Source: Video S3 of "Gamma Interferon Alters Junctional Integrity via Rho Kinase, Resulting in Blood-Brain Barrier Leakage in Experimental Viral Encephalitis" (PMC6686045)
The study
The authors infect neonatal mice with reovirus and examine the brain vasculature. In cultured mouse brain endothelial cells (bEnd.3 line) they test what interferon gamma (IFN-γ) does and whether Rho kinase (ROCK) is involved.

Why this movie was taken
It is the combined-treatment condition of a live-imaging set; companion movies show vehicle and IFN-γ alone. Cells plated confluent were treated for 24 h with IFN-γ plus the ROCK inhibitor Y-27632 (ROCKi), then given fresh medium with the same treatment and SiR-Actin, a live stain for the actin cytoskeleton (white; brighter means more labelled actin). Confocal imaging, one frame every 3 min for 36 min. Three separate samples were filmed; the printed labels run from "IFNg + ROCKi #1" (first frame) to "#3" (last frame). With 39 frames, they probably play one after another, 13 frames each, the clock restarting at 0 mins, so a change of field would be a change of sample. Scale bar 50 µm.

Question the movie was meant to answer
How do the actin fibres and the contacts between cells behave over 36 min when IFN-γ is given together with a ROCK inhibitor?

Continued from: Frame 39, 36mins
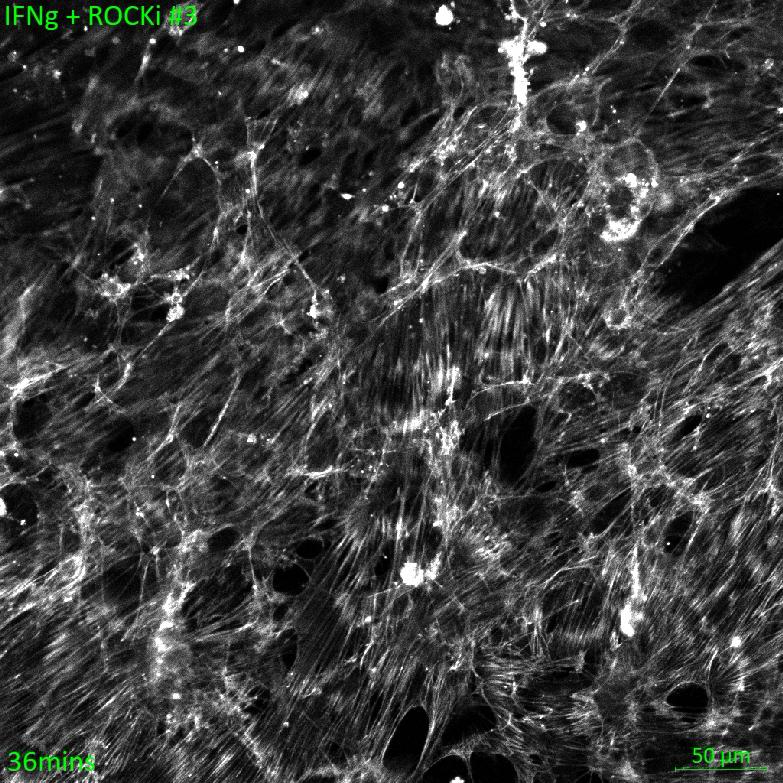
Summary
Brain endothelial cells balance adhesion at their borders against the pull of actomyosin, which ROCK normally strengthens. In all three bEnd.3 cultures, 24 h of IFN-γ plus Y-27632 left largely joined sheets with abundant stress fibres. Most fibres kept their directions for 36 min, and no sheet contracted as a whole.

Openings formed locally in each. In sample 1, one beside a branched border reached nearly 20 µm by 15 min, then held, and a longer one at lower left broadened to about 23 by 42 µm. In sample 2, several opened by 15 min, yet a rimmed hole filled between 18 and 30 min and the large gap present from the start lost about half its area. In sample 3, openings enlarged at the bottom, centre and lower left by 15 min, then mostly held; two slits at lower right merged into one of about 18 µm, and one at the bottom began to shrink. Cytoplasm or cell edges probably recede between anchored bundles, while protrusions reseal some sites. Actin-rich protrusions also folded or condensed. Uneven focal drift, perhaps with bleaching, limits readings of dim areas.

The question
With both drugs, stress fibres persist and most keep their directions, while contacts are largely maintained but locally dynamic: openings appear, widen, hold and sometimes close. Comparing 0 with 36 min in samples 1 and 3 shows persistence and opening; sample 2 shows closure.

The companion movies add a tentative comparison. Over 9 min, local actin features shifted by a median of about 0.15–0.6 µm here, 0.5–0.9 µm with IFN-γ alone and 0.1–0.3 µm with vehicle, whose images are partly saturated. Dark, actin-poor openings gained about 0.6–2.8% of the field here, 4–7% with IFN-γ alone and 2–4% with vehicle. This fits Y-27632 damping IFN-γ-driven actin movement and opening without stopping either. Sample 2 overlaps the IFN-γ-alone range for movement, each condition has three cultures, and inhibitor alone is missing. Actin alone cannot separate gaps between cells from holes through them, and junction proteins, force and leakage were not measured. The larger gaps at 0 min in samples 2 and 3 have unknown causes.

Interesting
1. Smooth-rimmed openings form in all three cultures. Some may be tunnels through thin cells, which in other endothelial cells with RhoA inhibited reach about 20 µm across before Arp2/3-driven membrane extensions reseal them [PMC5490010]; those 30–40 µm long are more likely gaps between cells. Similar openings also form without Y-27632, so ROCK inhibition need not cause them. I am confident that several are real, but unsure of their type. Imaging a membrane marker with VE-cadherin, plus tracer leakage, would distinguish them; inhibiting Arp2/3 would test whether resealing needs lamellipodia.

2. Dense stress fibres survive Y-27632. Persistence is clear; its cause is not. Formins, other myosin kinases or incomplete inhibition could maintain them, and SiR-Actin, a jasplakinolide derivative of a kind that stabilises filaments [PMC12684325], might contribute. Measuring phosphorylated myosin light chain, cutting fibres by laser and repeating with LifeAct would help.

3. Some actin structures shorten abruptly: sample 2's stalked blob between 18 and 21 min, and its branched strand between 30 and 36 min. This suggests residual local tension or detachment, with moderate confidence. Faster imaging with an adhesion marker, with and without blebbistatin, would separate active contraction from elastic recoil.

